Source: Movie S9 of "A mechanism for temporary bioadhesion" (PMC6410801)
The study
The authors investigate how the small marine flatworm Macrostomum lignano repeatedly sticks to surfaces and lets go in seawater. Its adhesive organs are in the tail plate; each consists of an adhesive gland cell, a releasing gland cell and a modified epidermal cell (anchor cell). Among other experiments, they change the surrounding medium or the surface and watch the behaviour of live worms.

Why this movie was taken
It is one of the tests of dissolved substances, here positively charged amino acids. A live, whole worm is in artificial seawater (ASW) containing 8% arginine and 3% lysine (caption and on-screen label; the main text describes 10% solutions of the monohydrochlorides). No genetic treatment or fluorescent marker is mentioned; the worm appears pale with a yellow-orange middle on a dark background. Live movies were made with a Leica MZ16 F stereomicroscope. Single view, with text titles overlaid. Frame interval, playback speed and scale are not given. No untreated worm is mentioned in the caption.

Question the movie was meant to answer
Does adding arginine and lysine to the seawater affect how the worm moves, attaches to the substrate or releases from it?

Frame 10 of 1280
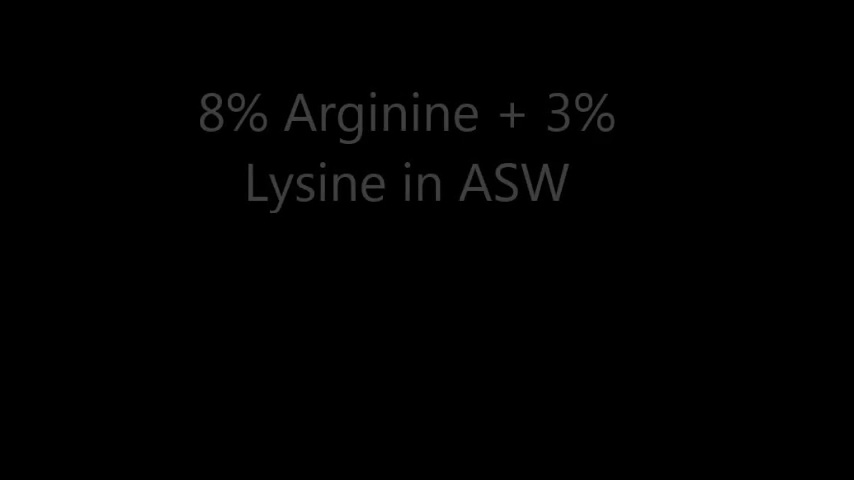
Macrostomum lignano sticks and lets go with its tail plate, where over a hundred small adhesive organs each pair two gland cells with an anchor cell. From other work, the adhesive gland secretes two large proteins: Mlig-ap2 binds the substrate, and Mlig-ap1 links it to the sugar-rich glycocalyx on the anchor cell's microvilli. Normally the worm glides on its cilia, bends and shortens with body-wall muscle, and anchors or frees its tail within moments. In the authors' model, the releasing gland secretes a negatively charged molecule that competes for positively charged Mlig-ap1, so the tail comes free and the glue stays behind.

Dissolved arginine and lysine test how far charge matters. These cations could mask negative groups on the glycocalyx or the substrate and weaken attachment, or neutralise the releasing molecule and hinder detachment. At these concentrations they also add a large osmotic load, perhaps nearly doubling that of seawater, so sluggishness or shrinkage would not by itself indicate an adhesive effect.

The worm's state is still unknown: this frame carries only the title naming the medium, with no animal in view. Attachment, release and movement must be judged from later frames, without an untreated worm for comparison.

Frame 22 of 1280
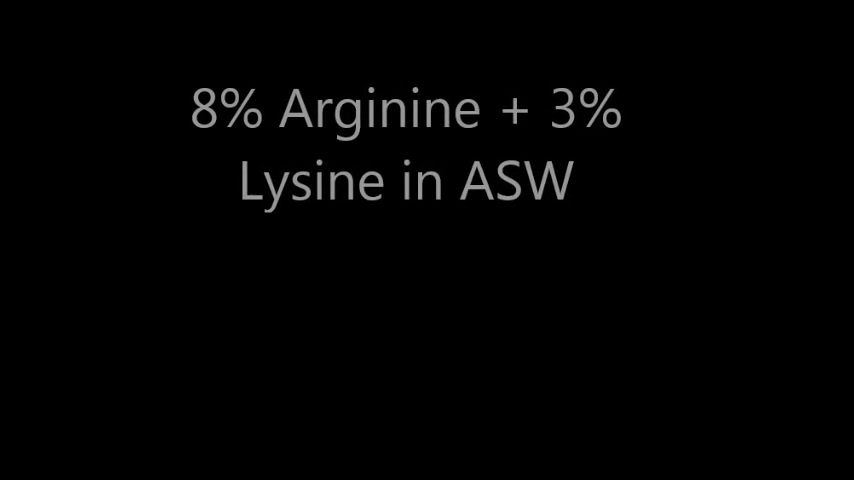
The worm has not yet come into view, so its adhesive organs, cilia and muscles still cannot be assessed; only the title naming the arginine and lysine medium is present. Nothing here supports or weakens either possibility, blocked attachment or blocked release.

One point to carry forward is that near seawater pH each of these amino acids has a net charge of about +1, so together they would raise the general ionic strength as well as offer positive groups to bind. If the tail later behaves abnormally, broad screening of charges would therefore be an alternative to specific competition with Mlig-ap1 or the releasing molecule. If the tail sticks and frees itself normally, that would argue against a release step easily disrupted by small dissolved cations, though it would not rule out a charge-based mechanism.

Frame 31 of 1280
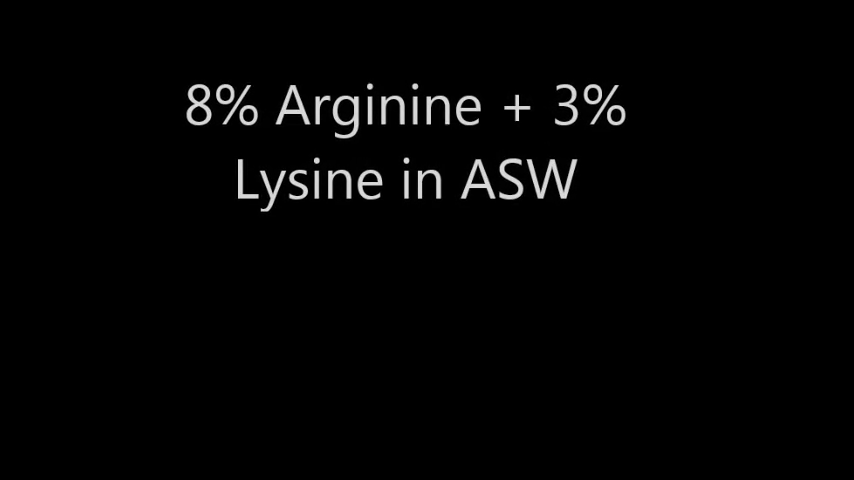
The worm is still out of view: only the title naming the medium is present, so this interval says nothing about how its cilia, muscles or tail adhesive organs cope with arginine and lysine.

When the animal appears, the two possible failures should look different. If attachment fails, the tail plate would slide or lift when the body pulls against it. If release fails, the tail would stay fixed while the body stretches and contracts against that anchor. Repeated anchoring and freeing in the same animal would show that both steps still work, at least with these cations in the surrounding water. Even then, the amino acids may not reach the narrow gap between the anchor cells and the substrate in time to compete there, so normal behaviour would be only weak evidence about the charges acting inside the bond.

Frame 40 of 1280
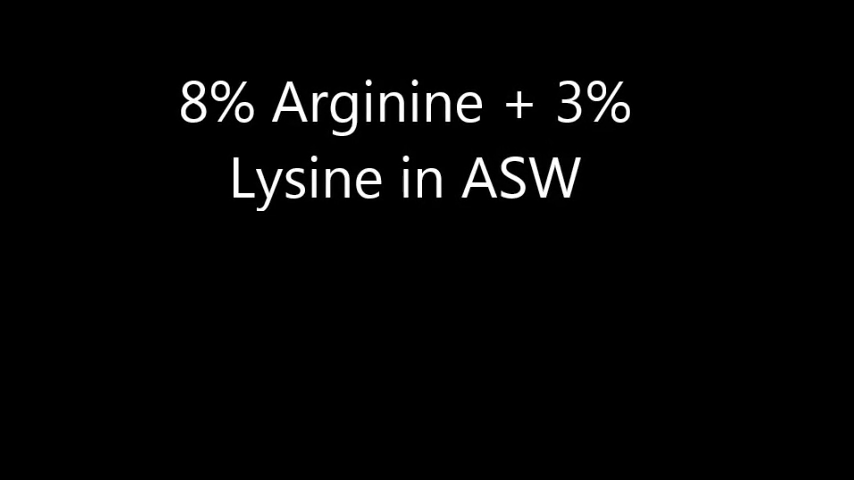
The worm has still not appeared, and only the title naming the medium is present, so the interval shows nothing about its gliding, attachment or release.

Arginine may also act on the glue by a route other than net charge. In work on other proteins, concentrated arginine suppresses aggregation and weakens contacts between proteins, partly because its guanidinium group stacks on aromatic side chains. If the tail later fails to hold, disturbed cohesion within the glue would therefore be another candidate, beside masking of the glycocalyx or the substrate. The time the worm has already spent in the medium is not given, so its first visible behaviour could be either an immediate reaction or a state reached after some adjustment.

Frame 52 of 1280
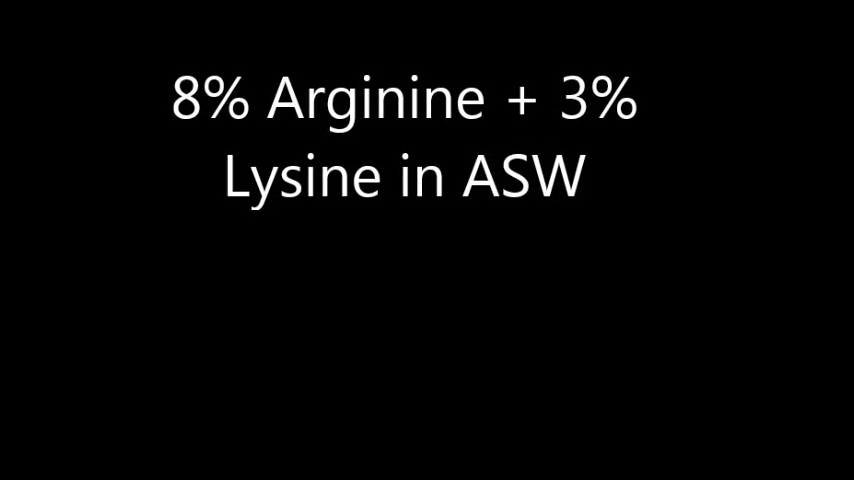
The worm is still out of view and only the title naming the medium is present, so its gliding, attachment and release remain untested, and none of the earlier alternatives gains or loses support.

The form in which the amino acids were added also affects how any later defect should be read. The main text describes monohydrochlorides, which bring chloride as the counterion. At roughly half-molar they would probably overwhelm seawater's weak bicarbonate buffer and, unless adjusted, pull the pH down from about 8 toward neutral. Free-base arginine and lysine would instead make it strongly alkaline, which could by itself harm cilia and epidermis and strip charge from the lysines of Mlig-ap1. The title does not say which form was used, so a pH effect stays possible in either direction, beside charge screening and osmotic stress.

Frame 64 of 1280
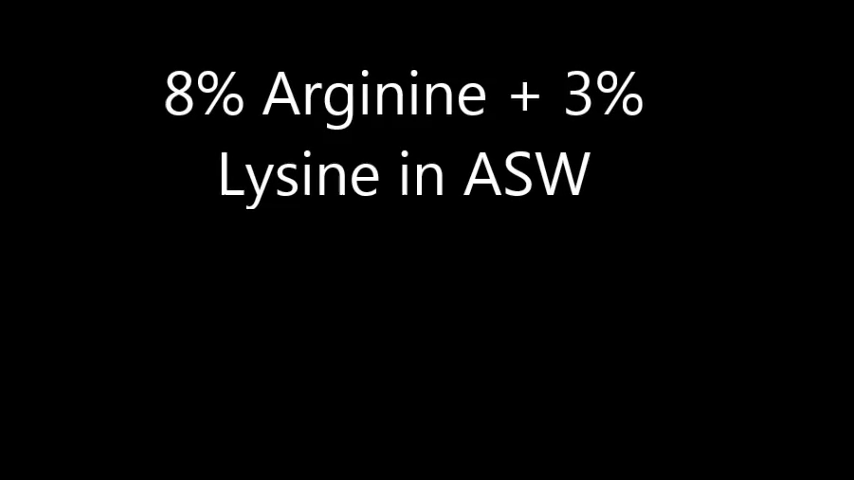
The worm has still not come into view. Only the title naming the arginine and lysine medium is present, so this interval says nothing about its gliding, tail attachment or release, and none of the earlier explanations gains or loses support.

The possible side effects of the medium, an altered pH, extra ions and a large osmotic load, would probably act on the whole animal. Slowed cilia or a shrunken body would point to them, whereas a defect confined to the tail would point more toward the adhesive organs.

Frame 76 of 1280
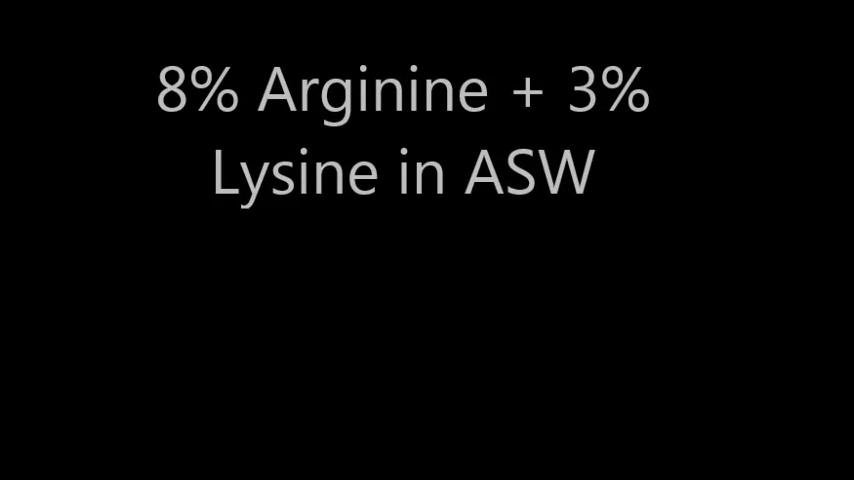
The worm is still out of view as the title naming the medium begins to fade, so its gliding, attachment and release remain untested and no earlier explanation gains or loses support.

When the animal appears, its movement away from the tail can serve as a partial internal control, since no untreated worm is shown. Cilia and body-wall muscle drive gliding and bending, whereas the gland and anchor cells of the tail plate make and break the bond. A worm that glides and bends vigorously but cannot hold or free its tail would point toward the adhesive system. A worm that is sluggish all over would suggest osmotic, pH or general toxic stress, and any failure of the tail would then be hard to assign to charge.

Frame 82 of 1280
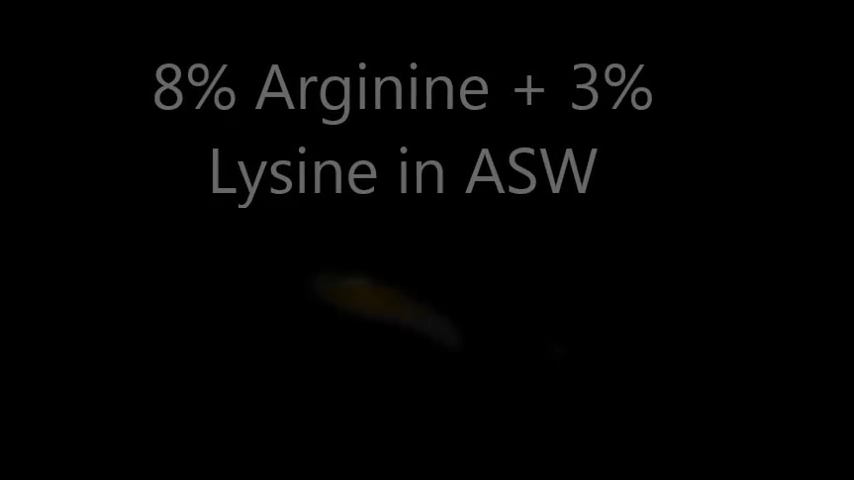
The worm has now come into view, extended and gently curved rather than balled up, so the arginine and lysine medium has not left it fully contracted at this moment. That is only weak evidence against severe osmotic shock, because body length before exposure is unknown.

The yellow-orange middle is probably the gut, coloured by the diatoms these worms are usually fed (PMC7053086). It lies closer to one end, while the other end extends as a longer pale stretch. In *Macrostomum* the brain, mouth and pharynx lie ahead of the blind-ending gut, so the longer, blunt pale stretch is probably the front of the body. The short pale tip next to the gut would then be the tail plate, though the image is still too dim to be sure.

The body keeps nearly the same place and shape over these few frames, as the scene is still fading in. The worm could be anchored, resting or simply caught between movements, so attachment and release remain untested.

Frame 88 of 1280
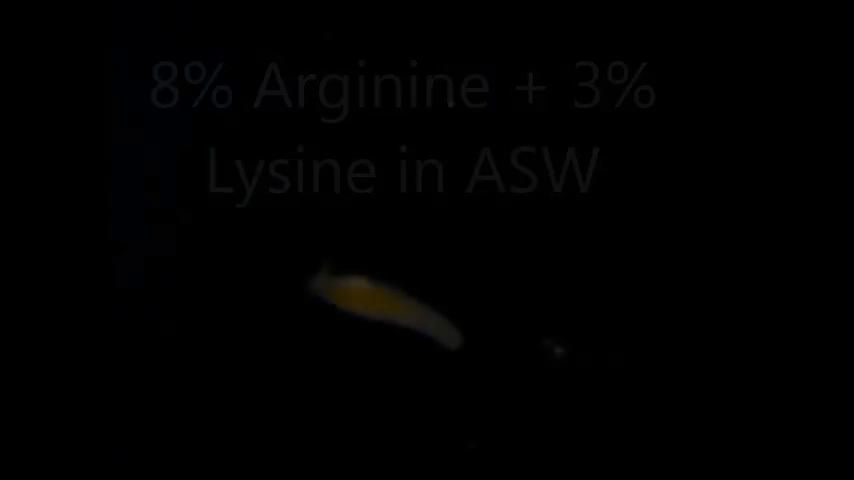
The worm stays extended and almost stationary, with no glide, bend or contraction distinguishable from the fade-in of the image. It could be holding on with its tail, or simply resting between ciliary or muscular movements, so its attachment and release are still untested.

The clearer outline fits the same orientation. The end nearer the yellow-orange gut is a small, flared pale tip, as a spread tail plate seen obliquely would be, whereas the far pale end is smooth and blunt, more like a head. The long pale stretch would then be the front of the body reaching forward, and the flared tip the place where the adhesive organs grip. A thin projection rises beside that tip; it could be a corner of the plate or material stuck there. The tip keeps its place, as an anchored tail plate would, but so does the rest of the worm, so this is not yet evidence of adhesion. The body pulling against one fixed end should settle both questions.

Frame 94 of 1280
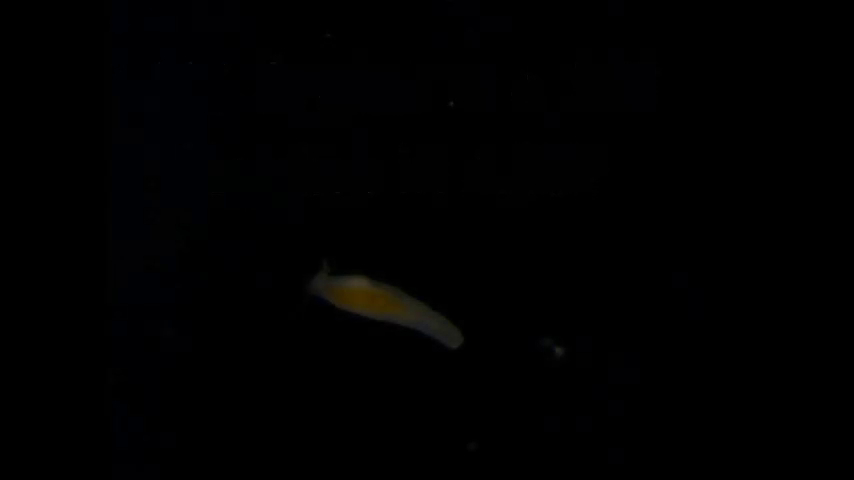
The worm stays in place, with no glide, bend or contraction beyond the brightening of the picture, so neither the grip of its tail nor its release has been tested yet. If its epidermal cilia are beating, something must be resisting their thrust, and the tail's adhesive organs would be the obvious candidate. If the medium has slowed or stopped the cilia, an unattached worm could rest just as still. The cilia cannot be resolved here, and only a few frames have passed.

The clearer view modestly supports placing the tail at the flared end, where the body narrows and then widens again, as it does into a tail plate. The thin projection beside it is fainter and darker than the body, so it need not be part of the animal. A dense pale mass lies along one flank of the gut toward that end. It may be a gonad or a developing egg, since eggs mature in the rear half of the body in *Macrostomum*, but it could also be another tissue.

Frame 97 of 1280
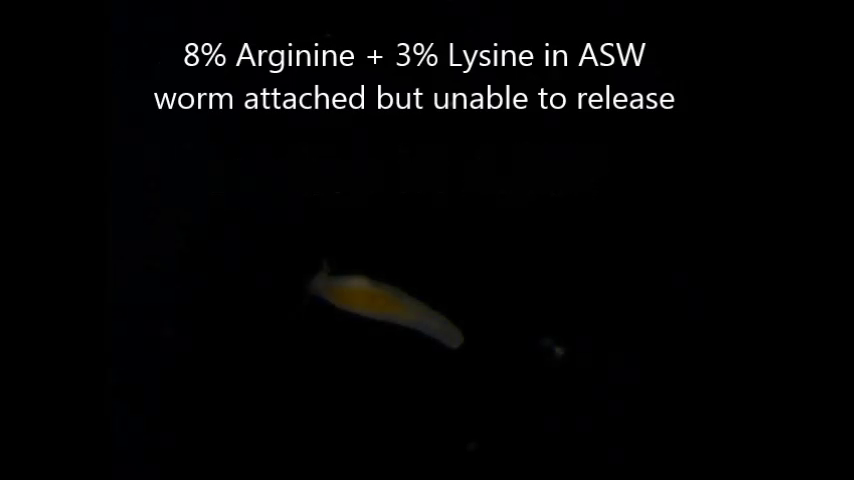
The worm has not changed posture or place, but the authors' label now says that it is attached and cannot release. That is their conclusion, presumably from the whole recording; these frames do not yet show the body pulling against a fixed tail.

If they are right, the bonds made by Mlig-ap2 with the substrate and by Mlig-ap1 with the anchor-cell glycocalyx survive in the arginine and lysine, which counts against general weakening of the glue. The step that fails would be the release. In the authors' model, the dissolved cations probably occupy the negatively charged releasing molecule before it can compete for Mlig-ap1. The releasing gland might instead fail to secrete, or stressed muscle might pull too weakly to peel the tail away. Vigorous but unsuccessful pulling would make weak muscle less likely, but would not separate a neutralised secretion from a missing one. It also matters whether the worm attached before or after entering the medium, because only the latter tests new bond formation.

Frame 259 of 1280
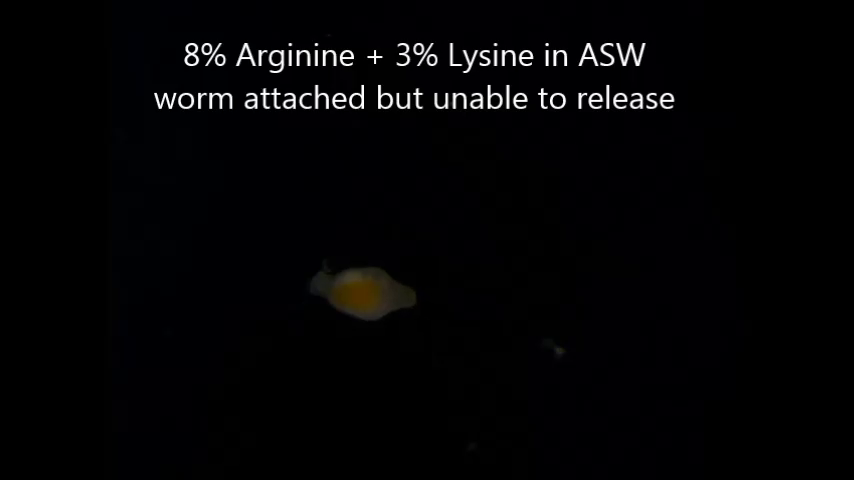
The worm now contracts hard toward its tail, giving the first visible sign of a fixed anchor. It does so in two quick steps. The blunt front end draws in first and thickens while the gut keeps its length, and the worm then pauses. The trunk shortens next, and the gut loses about a quarter of its length and broadens, leaving the body about two-thirds as long as before. The head tip afterwards pokes out and draws back slightly. Longitudinal body-wall muscles are probably shortening the front and then the trunk, and because soft tissue keeps its volume, the trunk and gut bulge sideways. That widening and the quick onset fit muscle action better than osmotic shrinkage, although the medium could still irritate the worm into contracting.

The flared end keeps its place while nearly all the movement occurs at the other end. An unattached worm would more likely draw both ends inward, so this supports an adhering tail plate at the flared end. It also makes paralysed muscle an unlikely cause of failed release. The worm has not yet clearly stretched away from its tail, however, so this shows holding more than an inability to let go.

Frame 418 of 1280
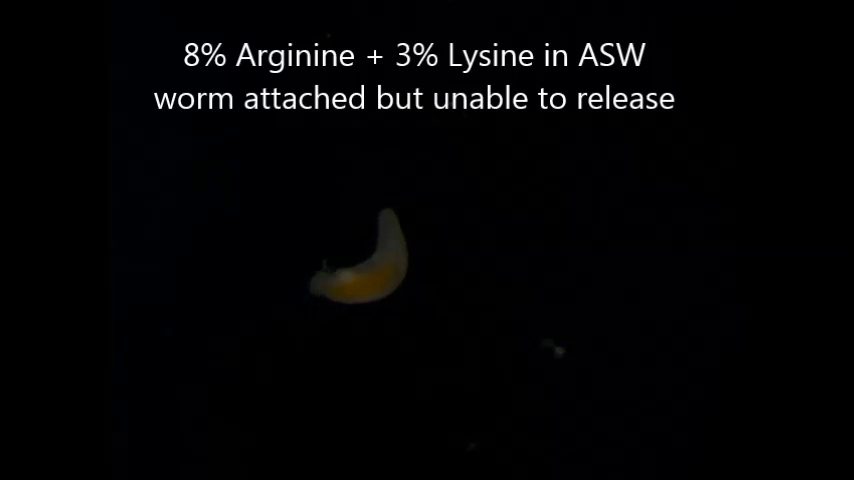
The worm recovers from its contraction and swings its front end around a tail that stays fixed. It first remains short, then bends sharply to one side and curls its head back toward the tail, pauses there, and finally reaches out with its front at an angle to the trunk. The bend probably comes from longitudinal muscles shortening one flank. Re-extension runs from the trunk forward: the gut lengthens and narrows while the head is still curled, and only then does the front stretch out, with the gut barely changing. Circular muscles probably squeeze the relaxed trunk first and the front afterwards. This reversal argues strongly against lasting osmotic shrinkage or paralysis as the cause of the earlier shortening.

The tail has now held its place through contraction, bending and re-extension, strengthening the case for intact adhesion. The body still curves rather than stretching taut, so a failed attempt to release is not yet demonstrated. The thin projection beside the tail does not follow the body's changes, so it is more likely material stuck there than a corner of the plate.

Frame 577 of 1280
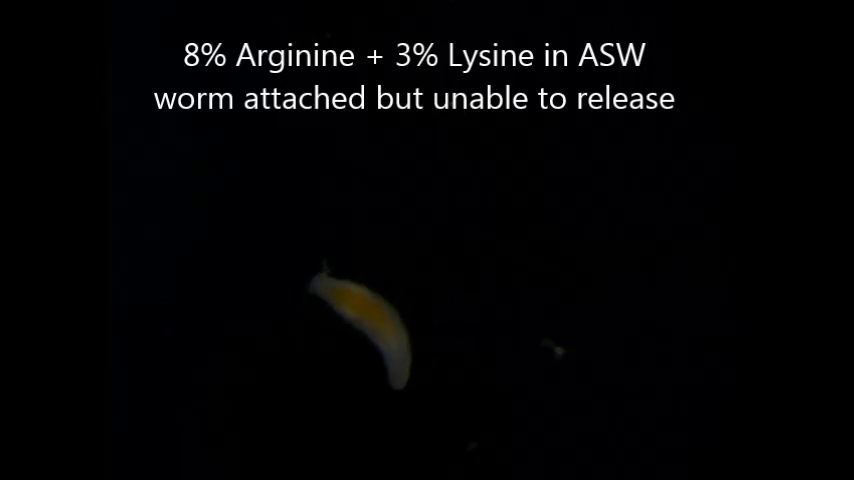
The worm sweeps its free front end from one side of its tail to the other, and the tail's grip survives the change in pulling direction. It first curls its head back toward the tail, then straightens and bends the head tip the opposite way. The trunk follows in one broad swing, stretches nearly straight and finally curves to the other side. Longitudinal muscles on opposite flanks probably shorten in turn, and ciliary thrust against the tether may help carry the body around.

The nearly straight posture, with the region in front of the tail narrowed, is the closest yet to a pull along the body axis. The tail still stays in place, so a failed release becomes more plausible, but neither the pulling force nor any secretion from the releasing gland can be seen. An anchor that pivots but does not slide fits bonds that tolerate changing load. The dense pale mass moves with the trunk, which supports internal tissue, perhaps a gonad or egg.

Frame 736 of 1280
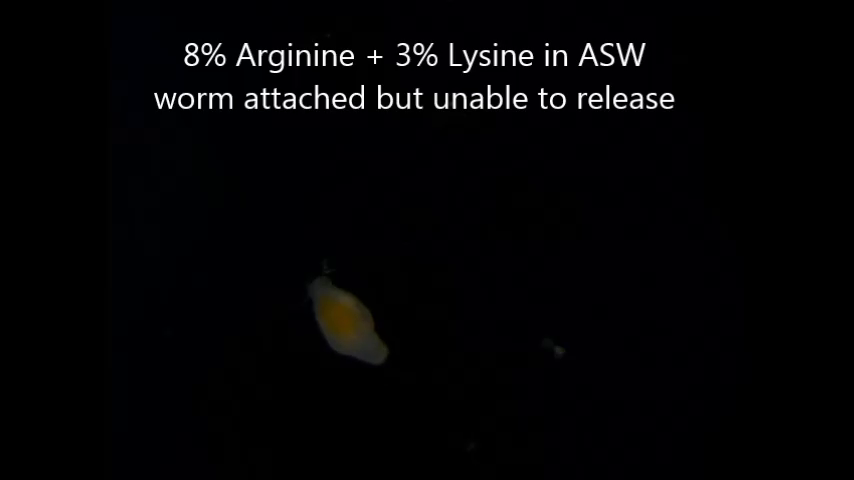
The worm makes its clearest straight-line reach away from the tail so far, then recoils onto the same anchor. It straightens and lengthens, narrowing just in front of the tail plate, and holds nearly full length. It then abruptly shortens to little more than half that length. While short, it hooks its head to one side and finally turns it back the other way. Circular muscles probably drive the reach, perhaps with ciliary thrust pulling on the tail, and longitudinal muscles the recoil, as the gut changes from long and narrow to short and broad.

The tail stays put throughout, which fits a failed release better than earlier postures did. Still, with the head free, the recoil itself may load the bond little, since it mainly draws the front backward against water drag. This second contraction and re-posturing shows that muscle still works; it may be an escape attempt or a reaction to irritation, and cannot reveal whether releasing secretion was blocked or absent.

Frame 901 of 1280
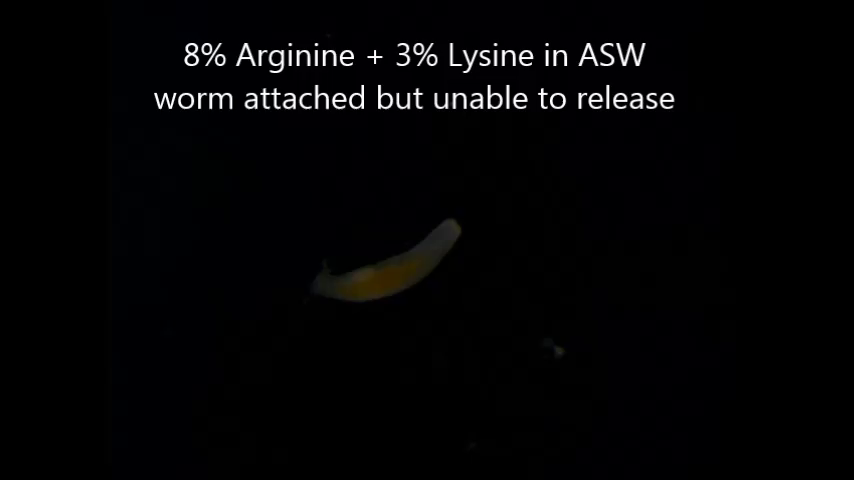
The worm recovers from its second contraction and sweeps its body around the same anchored tail. The front lengthens and bends to one side first, and the worm then holds much the same posture for a while. During that hold the gut keeps growing longer and narrower, so the trunk is still being drawn out although the outline barely changes. The trunk then swings in the direction the head was pointing, and the bend opens into a long, shallow arc. Circular muscles are probably squeezing the trunk against relaxing longitudinal muscles. Because the swing follows the head's direction, ciliary gliding may be hauling the body around its tether, as if the worm were trying to leave.

The tail turns in place by roughly 50 degrees without sliding, so the bond also holds as the pull changes direction. Repeated vigorous movement without departure strengthens the case for failed release, though the cause remains hidden. The thin projection stays put while the tail rotates beside it, which makes foreign material the best reading of it.

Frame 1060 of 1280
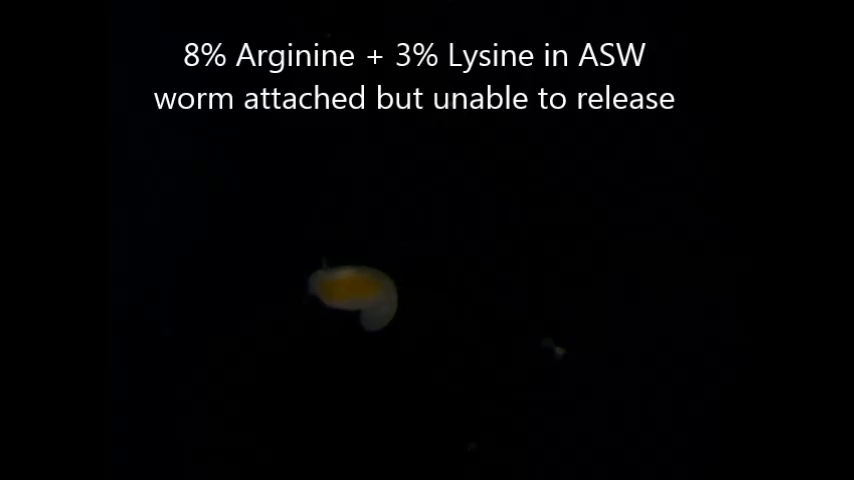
The worm goes through a third cycle of bending, recoil and curling while its rear remains at the same anchorage. The front first shortens and bends sharply to one side, then stretches out again along the new direction. An abrupt contraction follows, probably of longitudinal muscles on all sides, and the gut becomes short and broad. The head is turned to the opposite side by then and stays there for a while, before curling back toward the tail as that flank shortens further.

By the end the narrow tail region has disappeared into a rounded rear. Its muscles may have drawn the trunk back over the tail plate, or the body may have rolled and hidden it. With the plate obscured, its grip can no longer be checked directly, but the rear has not moved off, so there is no sign of release. Recurring contractions fit repeated escape attempts, though irritation by the medium could produce them too. The next extension should show whether the anchor still holds.

